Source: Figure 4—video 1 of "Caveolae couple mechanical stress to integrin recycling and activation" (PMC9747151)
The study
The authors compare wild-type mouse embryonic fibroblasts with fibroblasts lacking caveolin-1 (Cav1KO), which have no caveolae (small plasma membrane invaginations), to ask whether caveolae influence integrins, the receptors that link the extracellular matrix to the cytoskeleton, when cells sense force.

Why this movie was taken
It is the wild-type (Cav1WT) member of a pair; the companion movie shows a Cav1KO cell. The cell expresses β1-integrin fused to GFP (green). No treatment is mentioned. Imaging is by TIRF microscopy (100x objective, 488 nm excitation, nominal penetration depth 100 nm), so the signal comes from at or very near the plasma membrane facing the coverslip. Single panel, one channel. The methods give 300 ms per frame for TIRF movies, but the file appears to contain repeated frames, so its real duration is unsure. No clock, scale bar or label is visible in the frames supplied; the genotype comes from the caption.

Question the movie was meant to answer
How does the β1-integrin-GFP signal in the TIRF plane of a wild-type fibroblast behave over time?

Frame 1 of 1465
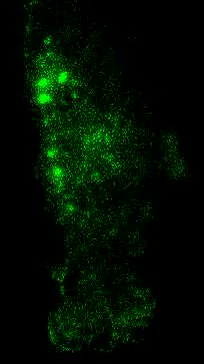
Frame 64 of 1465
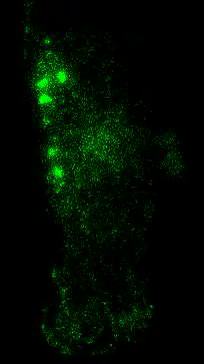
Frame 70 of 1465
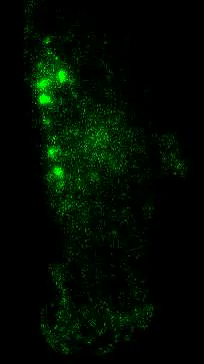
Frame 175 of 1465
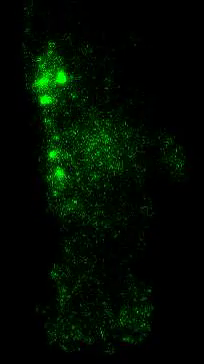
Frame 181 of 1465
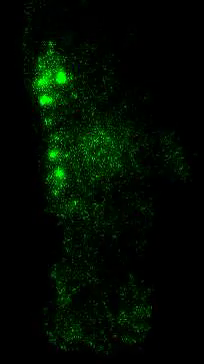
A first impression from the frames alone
The outer β1-integrin spot swings around its neighbour in mostly one direction through the whole record. Seen: the outer spot starts directly above its smaller neighbour (1-293), leans outward (461-676), sits diagonally outward (753-795), comes level with it (about 859-963) and ends diagonally below the bridge elbow (1465). By eye this is well over 90 degrees of turning, mostly in one sense, with wobble at about 1339-1423. It carries on through the dimming and refilling and across both joins. The notes reported these moves piecemeal. The relative angle is immune to stage drift. Inference: repeated independent vesicle arrivals would not be expected to give an ordered angular path, so this favours one flexible or tethered structure (endosomal tubule, membrane fold or cluster on a deforming cortex) that turns while its near-surface content varies. The neighbour becomes an elbow after about 1130, so its position there is less certain.

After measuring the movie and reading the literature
Integrin spot slides round its neighbour, then steps
In one wild-type fibroblast a bright integrin spot at the cell edge moves smoothly about 45 to 64 degrees around a smaller neighbour, then dims, steps abruptly and partly reverses, so one continuous swing through the whole movie is not shown, and a similar spot-round-spot move is also seen in the cell lacking caveolin-1.

The tests that would settle the mechanism, labelling of microtubules, actin or recycling endosomes and drug treatment, cannot be run on this file. What can be said concerns one spot in one wild-type cell.

The first reader saw a bright β1-integrin spot swing around a smaller neighbour through the whole movie and took it as one tethered structure. The early part is real. The neighbour-to-outer direction goes from 91 degrees at frame 1 to 101 at 469, about 137 at 802-808 and 155 at about 901, while the direction from the neighbour to the brightest spot stays near 45-55 degrees. A second tracker agrees. The turn is not purely a swing round a fixed pivot: between 505 and 799 the outer spot moves outward and down while the neighbour moves inward.

The later part is not a smooth swing. The spot dims from about 810, steps about 40 degrees between 907 and 913, and turns back nearly 30 degrees by 1045. After about 1100 the neighbour is absorbed in a bridge, so the angle has lost its origin, and another dimming comes before the final position. I first read the steps as replacement by a new spot. A direct test went partly against that: at 907-910, and again near 1447, the point midway between old and new sites brightens first or is briefly the brightest, as a fast move would give. Light from the neighbour could do the same, so this is undecided.

The best account is a long-lived integrin-rich compartment or cluster sliding along the flank, with dimming, small steps and merging (about 0.55). A tethered pivoting structure remains possible (about 0.22).

Of four other movies opened, one shows a similar move, checked by eye, and that is the caveolin-1 knockout. The apparent cases in one wild-type and one hypo-osmotic movie did not hold up. Turns of this size also appear among unchecked pairs in the main movie, so it is not shown to be exceptional.

The paper calls wild-type integrins stable and largely immobile. Figure 4 figure supplement 1B shows this very trio, rotated, matching frames 748 to 1171, so the dimming, displaced return and bridge are in print under an arrow captioned as stability, but are neither described nor measured; the plots are of intensity only. The nearest opened papers report discontinuous endosome rotation and β1-integrin vesicle delivery. What is left as new is small: measured turning and stepping of one spot in a cell presented as stable.

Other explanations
1) One tethered or flexible structure (tubule, fold) pivoting throughout, about 0.22. For: near-constant radius to 800; later bridge; midpoint brightening at both steps. Against: step at 907-913, 28 deg reversal 937-1045, two deep dimmings, neighbour itself moves; no tether was identified before about 810. The deciding tests (microtubule, actin, Rab11 or EHD1 label; nocodazole, blebbistatin) cannot be run here.
2) Shear of the flank cortex or edge carrying surface clusters, about 0.15. For: outer spot moves outward while neighbour moves inward; the trio contracts (28 to about 21 px). Against: brightest-neighbour axis hardly turns. No actin or edge marker.
3) Replacement by new material at nearby sites after 904. It does not explain 1-904. About 0.4 for the later steps, undecided: for, the old site fades as a new one brightens 7-8 px away; against, the midpoint is briefly brightest at 907-910.
4) Whole-cell rotation, drift or splicing as cause of the early turn, about 0.02: reference axis flat, turn lies within segments.
5) Saturation or fit artefact for the early turn, about 0.03: saturated pixels exist, but two trackers and an angular kymograph agree to about 900. Exact angles after 1100 are unreliable.

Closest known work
PMC9747151 (opened, source): same cell and event in supplement 1B, captioned stable; no angle measured.
PMC11304332 (opened), nearest for motion: live-cell endosomes show discontinuous rotation, read with gold nanorods and linked to motor exchange. Same: angular motion with pauses and steps. Differs: rotation of one endosome, no integrin, no spot moving round another.
PMC5603536 (opened), nearest for cargo: β1-integrin-pHluorin TIRF in fibroblasts shows vesicle fusion near focal adhesions. Differs: brief events, no turning.
PMC8353527 and PMC5089861 (abstracts only): integrin recycling with tubule scission or endosome motility; no pivoting in the abstracts.
LEFT AS NEW: a measured early turn and later steps of one integrin-rich spot relative to its neighbour, in one wild-type cell whose panel is captioned as stable.

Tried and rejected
Whole-group rotation, splice or drift as cause: rejected for the early turn. My own claim that the spot is replaced at 907-913: downgraded to undecided after a check. Automatic pair turns in WT video 4 and hypo-osmotic video 5: rejected by eye. First pair test printed nothing; the rerun found no pairs in the knockout and missed the upper trio, so the tracker was validated segment by segment. The lower flank control pair failed because the tracks merged. Background in the main movie: 36 overlapping, unchecked pair-windows, median net turn 6 deg, 8 at or above 25 deg and 5 at or above 40, so a turn of this size is not shown to be exceptional. Literature searches found no match for pivoting integrin structures.

